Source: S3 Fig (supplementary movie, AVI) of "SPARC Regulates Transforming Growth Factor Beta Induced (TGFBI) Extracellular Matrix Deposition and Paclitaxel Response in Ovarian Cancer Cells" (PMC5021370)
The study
The authors grow human Met5A mesothelial cells until they deposit a matrix, remove the cells, and use the remaining matrix to study how SPARC relates to TGFBI in it and how ovarian cancer cells behave on it, including their motility and paclitaxel response.

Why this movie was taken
It is the control of a motility experiment. SKOV3 human ovarian cancer cells stably expressing GFP are plated on matrix made by Met5A cells carrying a control (non-target) shRNA; the companion movie uses matrix from SPARC shRNA cells. No drug is mentioned for this assay. Single panel, widefield epifluorescence, 10X objective, greyscale: the bright signal is GFP marking the SKOV3 cells; the matrix is not labelled. Caption: one image every 2 min; printed clock in hours:minutes, 00:00 to 28:16. The methods state 15 h of imaging, with tracking over 10 h, and only about half the frames are distinct, so the true time scale is unsure. No scale bar is visible in the frames supplied.

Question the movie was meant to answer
How, how far and how fast do SKOV3 cells move on the control matrix, for comparison with the other matrix?

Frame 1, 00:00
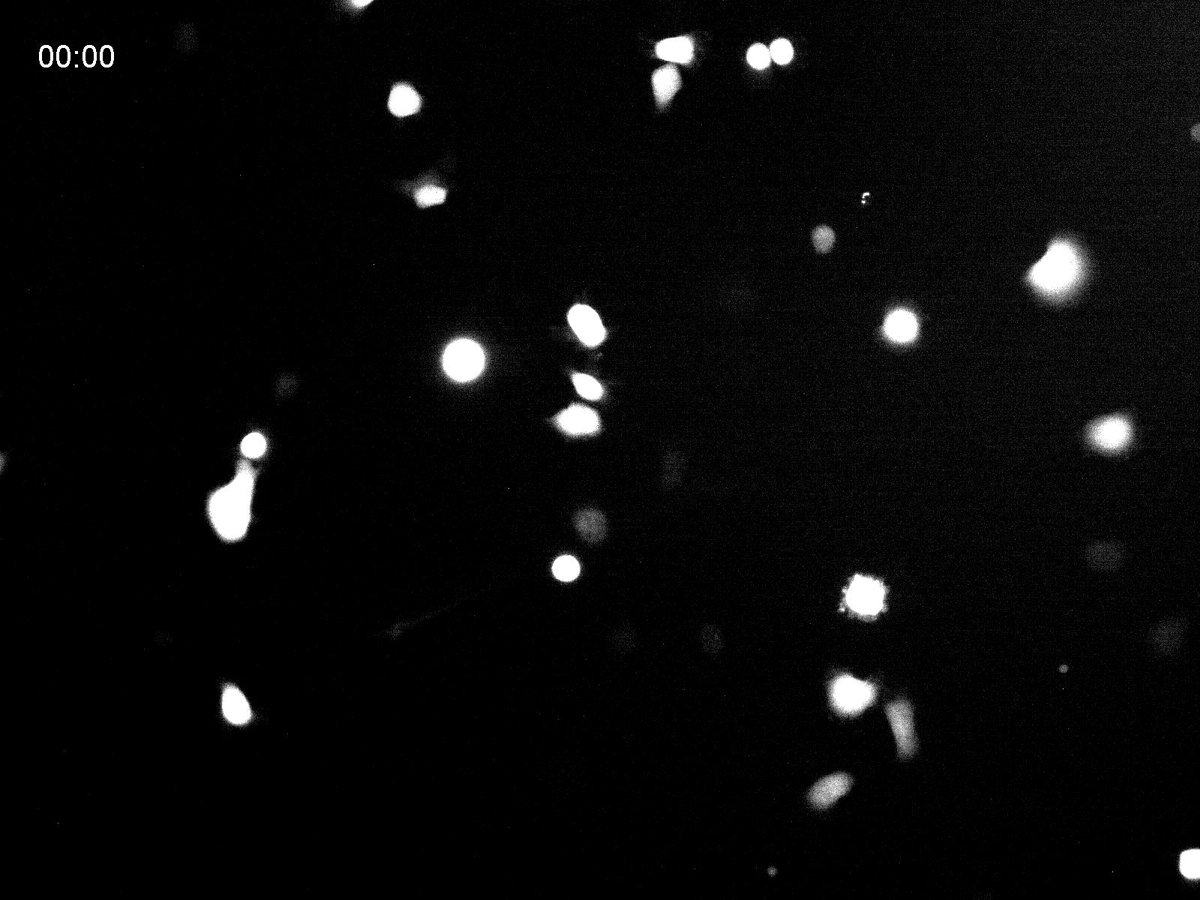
SKOV3 ovarian cancer cells are starting out on a cell-free matrix laid down by control Met5A cells, a stand-in for the mesothelial matrix that tumour cells meet when they spread across the peritoneum. From other work, such matrices offer fibronectin, collagens and TGFBI, which cells grip through integrins. Actin pushes the front forward, new adhesions hold it, and myosin pulls the rear along. SPARC, a matricellular protein, can tune matrix assembly and adhesion. Because SPARC is not knocked down here, this movie sets the baseline for path and speed.

The cells are sparse and mostly separate, so many should be able to migrate individually. They are at mixed stages of attachment: several are compact and round, while others are elongated or taper to a point, suggesting that they have gripped the matrix and begun to polarise. Round cells could be newly settled, in mitosis or dying; the touching round pair may be recent daughters. One cell has a knobbly margin, probably blebs or short protrusions. GFP level varies widely between cells, which probably reflects expression differences, though focus may contribute. Thin lamellipodia could be missed beside the saturated cell bodies. One frame cannot yet show movement.

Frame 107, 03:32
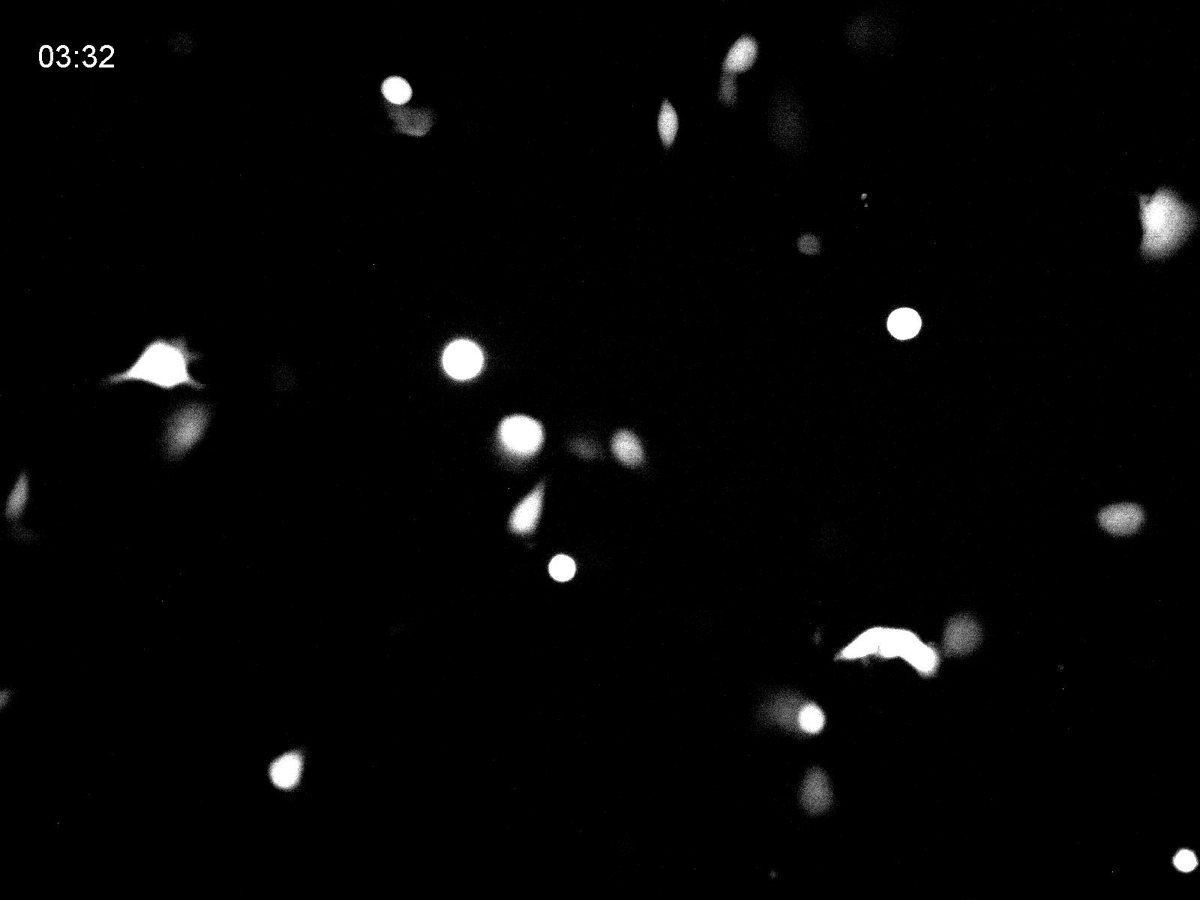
The SKOV3 cells are now crawling independently, each following its own path. The strongly GFP-positive cell on the left travels several body lengths, pulling in its tail, turning and extending new pointed processes, which suggests repeated cycles of protrusion, grip and rear retraction. Others move a few body lengths or less, in different directions, while two round cells stay put, so stage drift cannot explain the movement. Those two have never spread; they may be dead or poorly attached.

Shape changes go both ways. The touching round pair spreads early and separates, which fits, but does not prove, recent daughters. As cells flatten they dim, probably because thinner cytoplasm gives less GFP per area. The knobbly cell spreads into a ragged crescent, making death blebbing unlikely. Near the top, a spindle cell rounds up again, and a central cell becomes large and round, either entering mitosis or losing adhesion; no division is visible yet.

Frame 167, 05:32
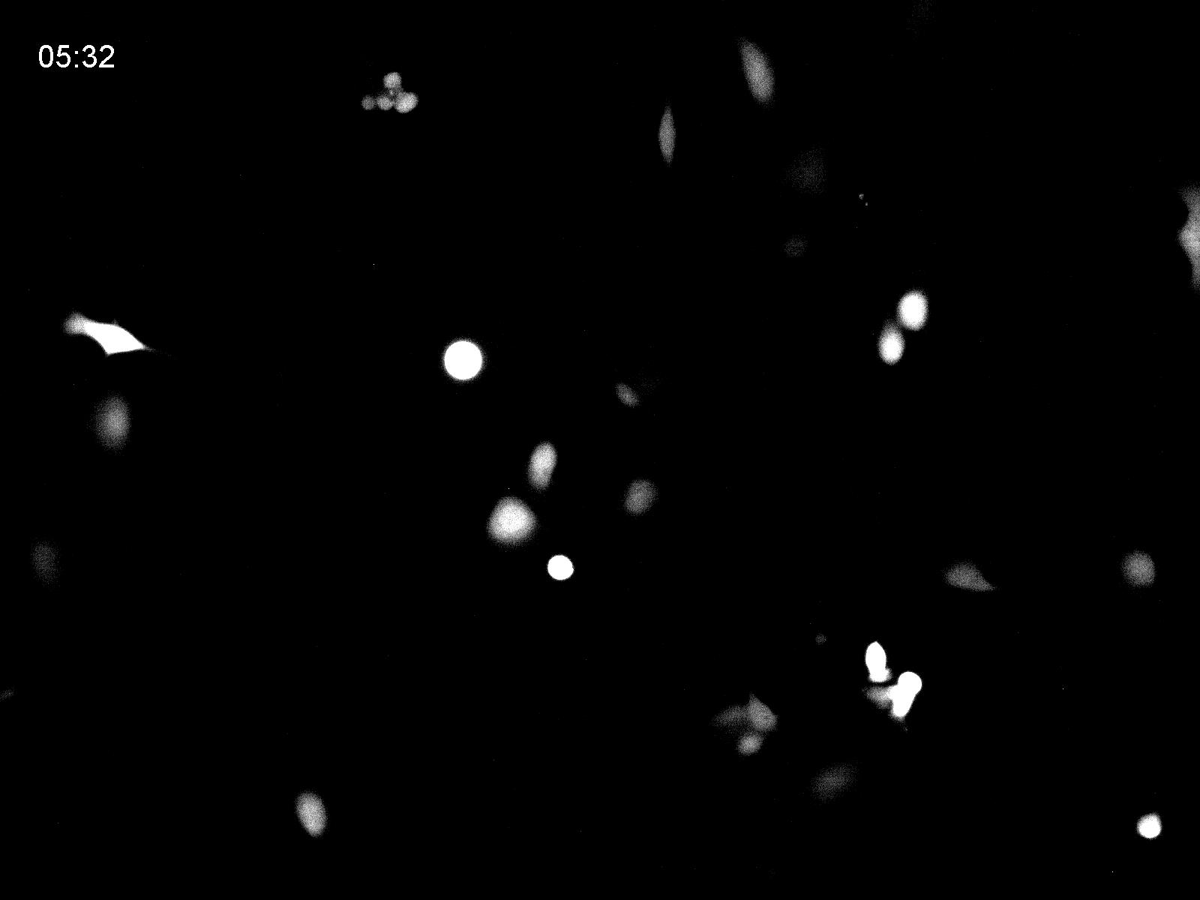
The SKOV3 cells are dividing as well as migrating on this matrix. At the right, a compact round cell becomes lobed at 03:40, then resolves into two similar daughters within about 40 clock minutes. The lobes fit cortical blebbing as the actomyosin ring pinches the cell. The daughters lengthen but stay close together, so division adds cells to track and interrupts the parent's path.

The crescent thins in the middle and parts without rounding first, so what earlier notes took for one spread cell was probably two joined cells, either neighbours or incompletely separated daughters. The large central cell creeps away undivided, which weakens the mitosis reading. Its tapered neighbour stretches past it, then shortens: contact does not lock them together.

Near the top left, the cell that had rounded up parts abruptly at 05:28 into two bodies of similar brightness, as expected if cytokinesis is starting, although apoptotic blebbing is not excluded. A dim neighbour pressed against it has already contracted into two small round bodies, so the cluster at 05:32 holds at least two cells and is not one cell breaking into pieces. The strongly GFP-positive left cell still crawls with a trailing tail, while the two never-spread round cells remain fixed.

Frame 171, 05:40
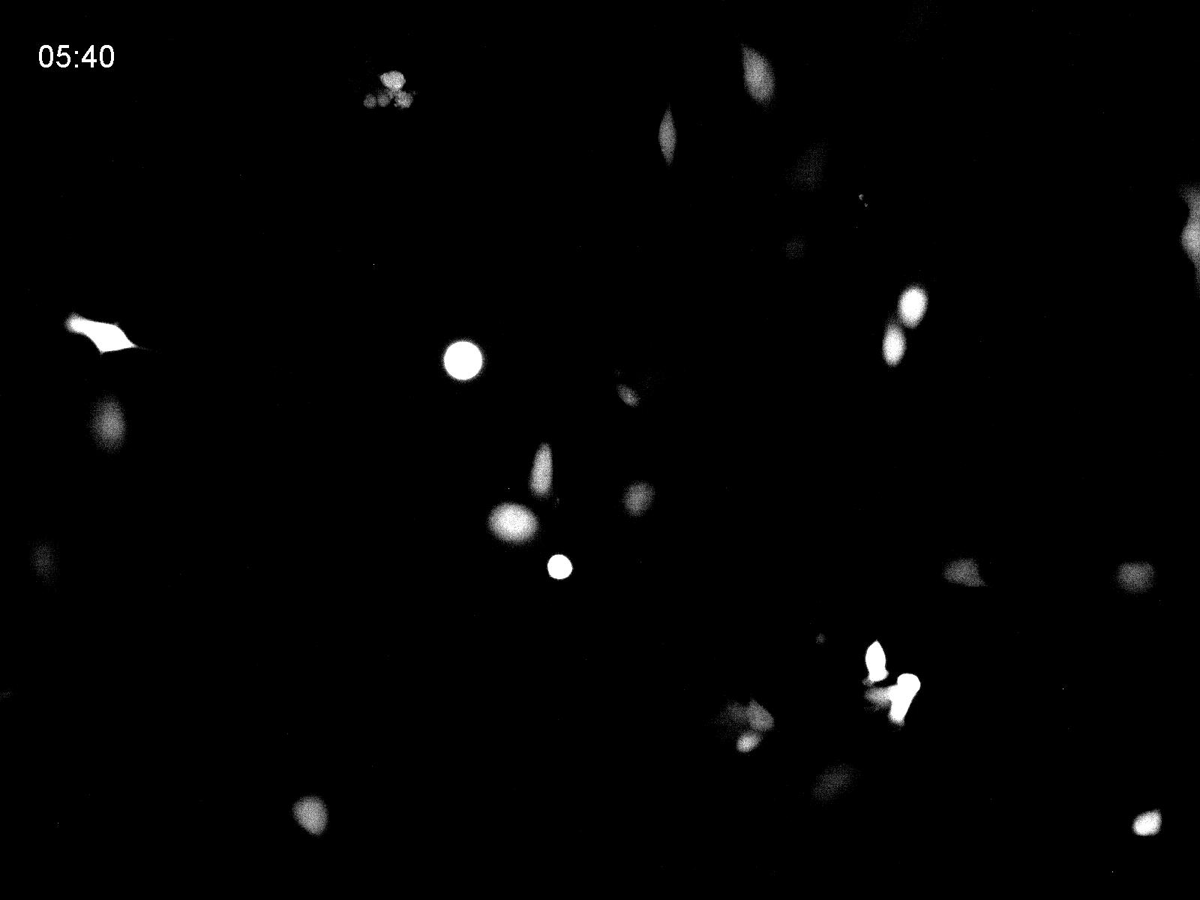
The SKOV3 cells change shape over these eight clock minutes but barely travel, as expected if protrusion and retraction are quick while net displacement builds up slowly. The strongly GFP-positive left cell draws in its pointed tail while its opposite end hardly advances, which fits myosin-driven rear retraction as old adhesions release. The central tapered cell narrows and its large neighbour becomes oval, still undivided. The lower daughter at the right slims, but the pair remains close together.

The cluster near the top left is still active: the two brighter bodies that parted at 05:28 become ragged with blebs but stay attached, which fits a contractile cortex during unfinished cytokinesis, with apoptosis not excluded. The two dim round bodies beside them remain separate from this and hold their places. The two never-spread round cells stay fixed.

Most cells vanish at 05:36 only because that image is incomplete; their return with similar shapes and positions rules out real GFP loss or detachment.

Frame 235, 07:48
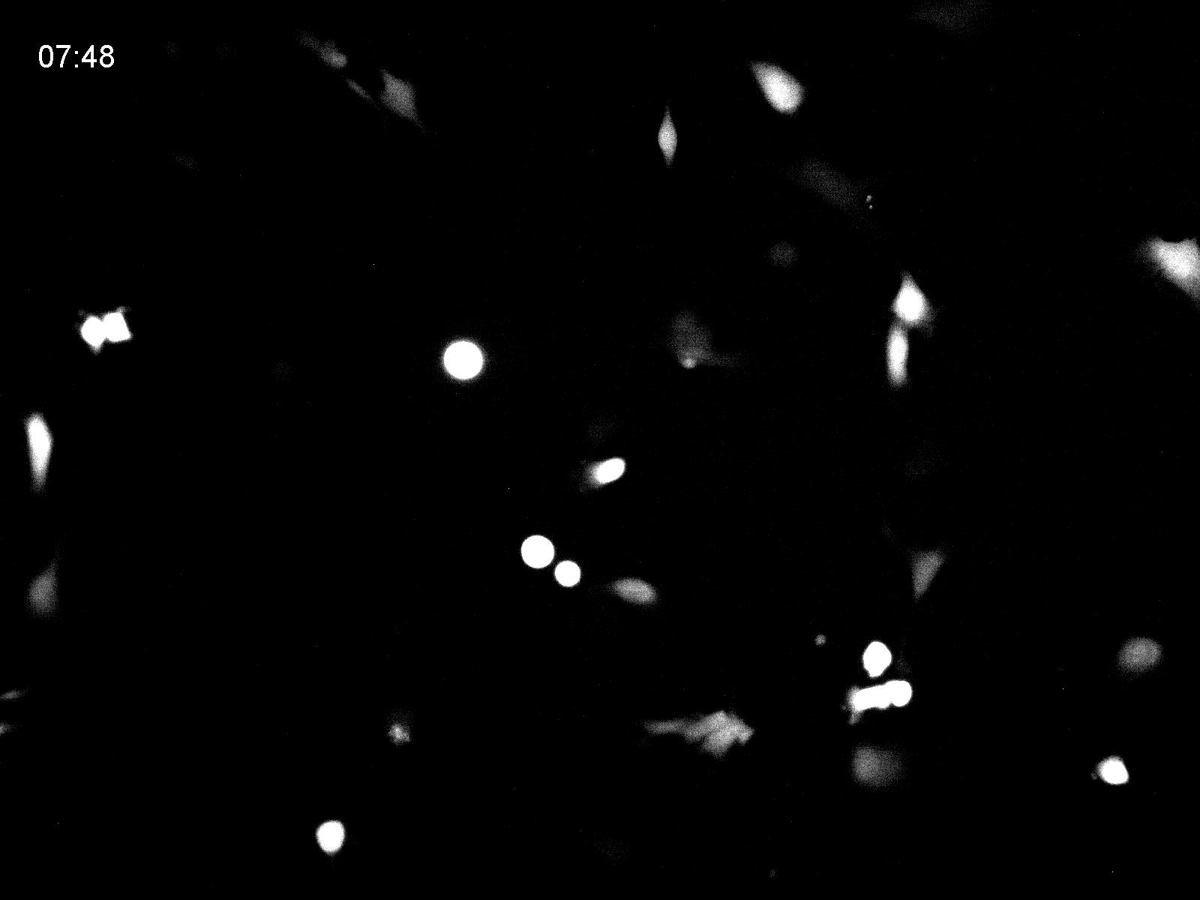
Division is now interrupting migration in the SKOV3 population. The strongly GFP-positive left cell stops crawling, pulls in its processes and is spherical by 06:24. It stays round for at least 40 clock minutes, then becomes lobed and resolves into two touching bodies. This fits mitotic rounding, in which focal adhesions are taken apart (PMC9106588) and the cortex stiffens, followed by blebbing cytokinesis. The tail retraction noted at 05:40 was therefore probably the start of rounding rather than a migration step.

Near the top left, the two bright blebbing bodies do not separate: the blebs are drawn in and both join in one smooth oval by about 06:12, which then spreads as a single pointed cell. Its survival argues against apoptosis, and the rejoining suggests that cytokinesis failed, though one daughter could be hidden against the other. The dim neighbour's two bodies re-spread beside it as faint, thin cells.

The large central cell creeps against the smaller never-spread cell, nudges it slightly, then becomes spherical. It may now be entering mitosis, although detachment remains possible. The nudge suggests its small neighbour is only loosely held. Other cells keep migrating: the tapered central cell turns and moves away, while the earlier daughters at the right remain adjacent.

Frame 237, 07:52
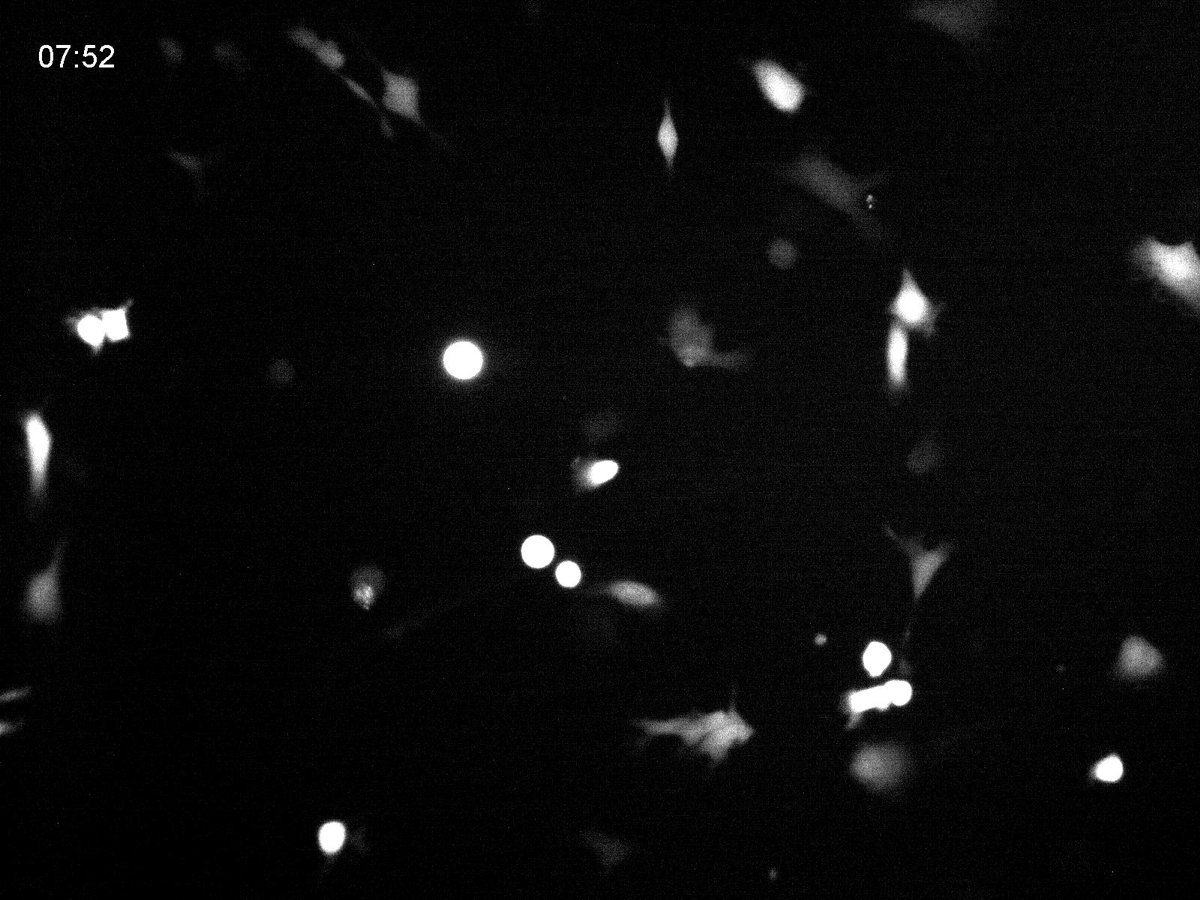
The SKOV3 cells barely travel in these four clock minutes, as expected for slow crawling, but their thin processes become easier to see. Dim cells, fine extensions and background all brighten together, so this is an exposure or contrast change and not new GFP expression. The triangular cell at the right has long, slender arms that were mostly hidden at 07:48, which means earlier outlines underestimated how far cells reach across the matrix. The large central cell, its small neighbour and the isolated never-spread cell still show no processes, supporting weak or absent spreading. The central cell has not divided.

The two daughters at the left stay in contact while small points project from their outer sides, probably early re-spreading, although the brighter image exaggerates this.

A dim, granular body left of centre appears several cell diameters from where a similar one lay. If it is the same body, that is far too fast for crawling: it is probably a loose, perhaps dying, cell drifting in the medium, and should not count as motility.

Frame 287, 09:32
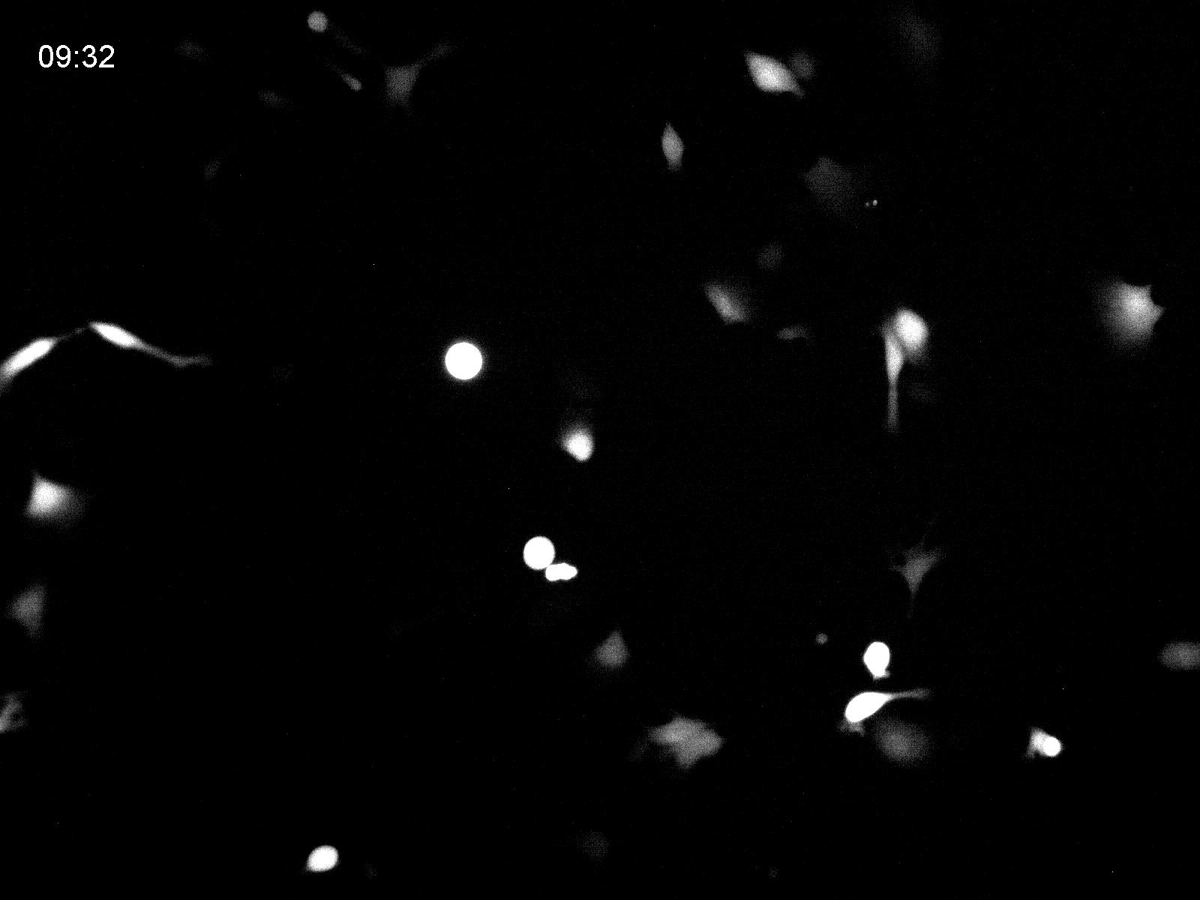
The divided SKOV3 cells are returning to migration. The two left daughters re-spread, become spindle-shaped and move in opposite directions, with only narrow trailing ends near each other by 09:32. They had elongated by 08:40, which fits integrin adhesions re-forming after mitosis and polarity pointing away from the shared contact.

Protrusion does not always produce travel. The triangular cell at the right repeatedly extends and withdraws long arms while its body hardly moves, probably because the competing fronts pull against each other. The bright cell above the central round pair elongates toward them, then reverses, so its path is longer than its net displacement. The small cell near the lower right travels about two body lengths.

The smaller never-spread cell in the central pair becomes two-lobed from about 08:56, so it is not inert as earlier suggested; late division or apoptotic blebbing could explain this. Its large neighbour remains spherical and undivided, so mitosis is still unproven.

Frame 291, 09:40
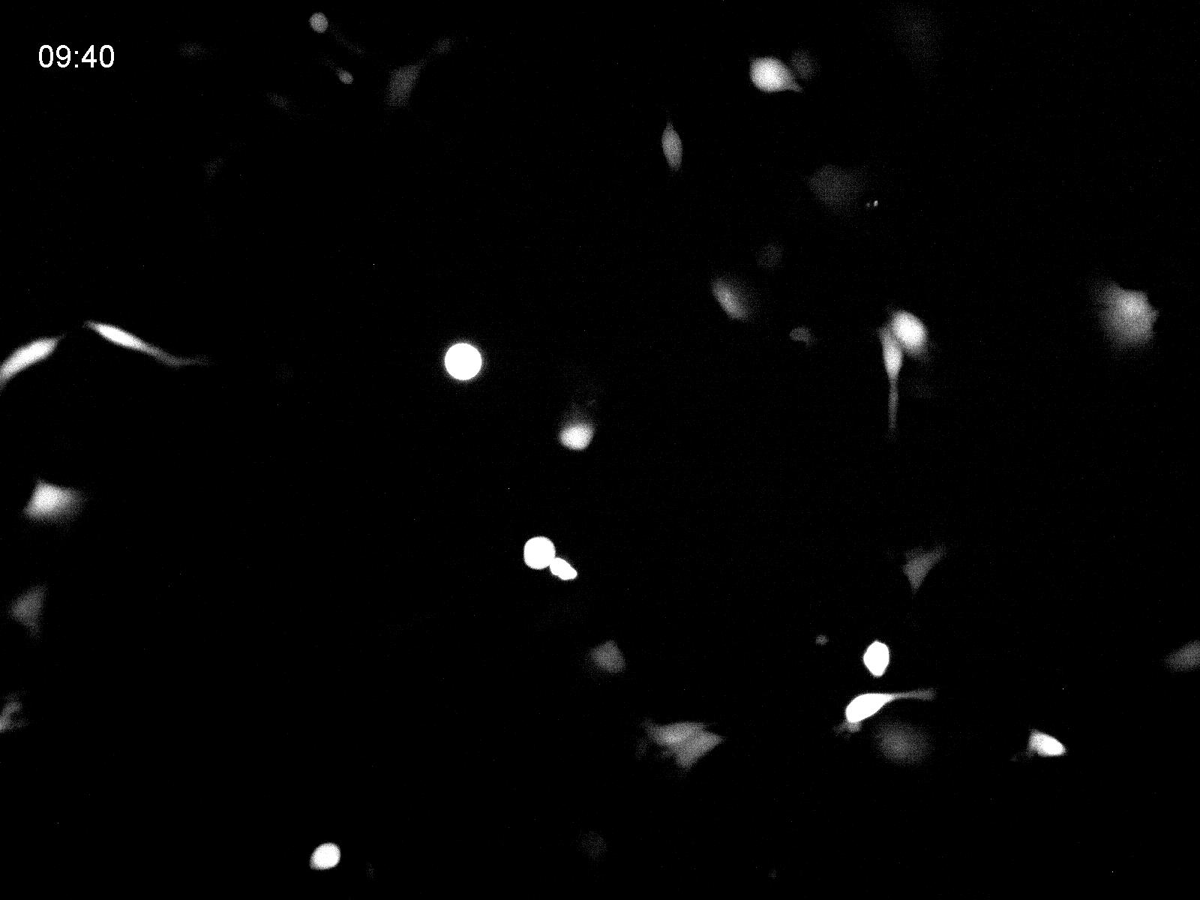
The SKOV3 cells are mainly remodelling their edges and moving little, because protrusions turn over in minutes while cell bodies take longer to travel. The left daughters are now clearly apart: the outer one has drawn in the thin trailing end that pointed at its sister, opening a gap. This fits myosin-driven rear retraction as the last adhesions release, and both stay spindle-shaped.

Retraction also dominates elsewhere. The triangular cell at the right loses its finest arms, and the bright cell near the top withdraws one pointed end but keeps the other, which could precede a change of direction. The bright cell above the central pair creeps further from it and becomes more compact.

The smaller cell of that pair tilts and its two lobes become less distinct. Such quick reshaping favours blebbing over completed division, though neither is proven. Its large neighbour remains spherical and undivided.

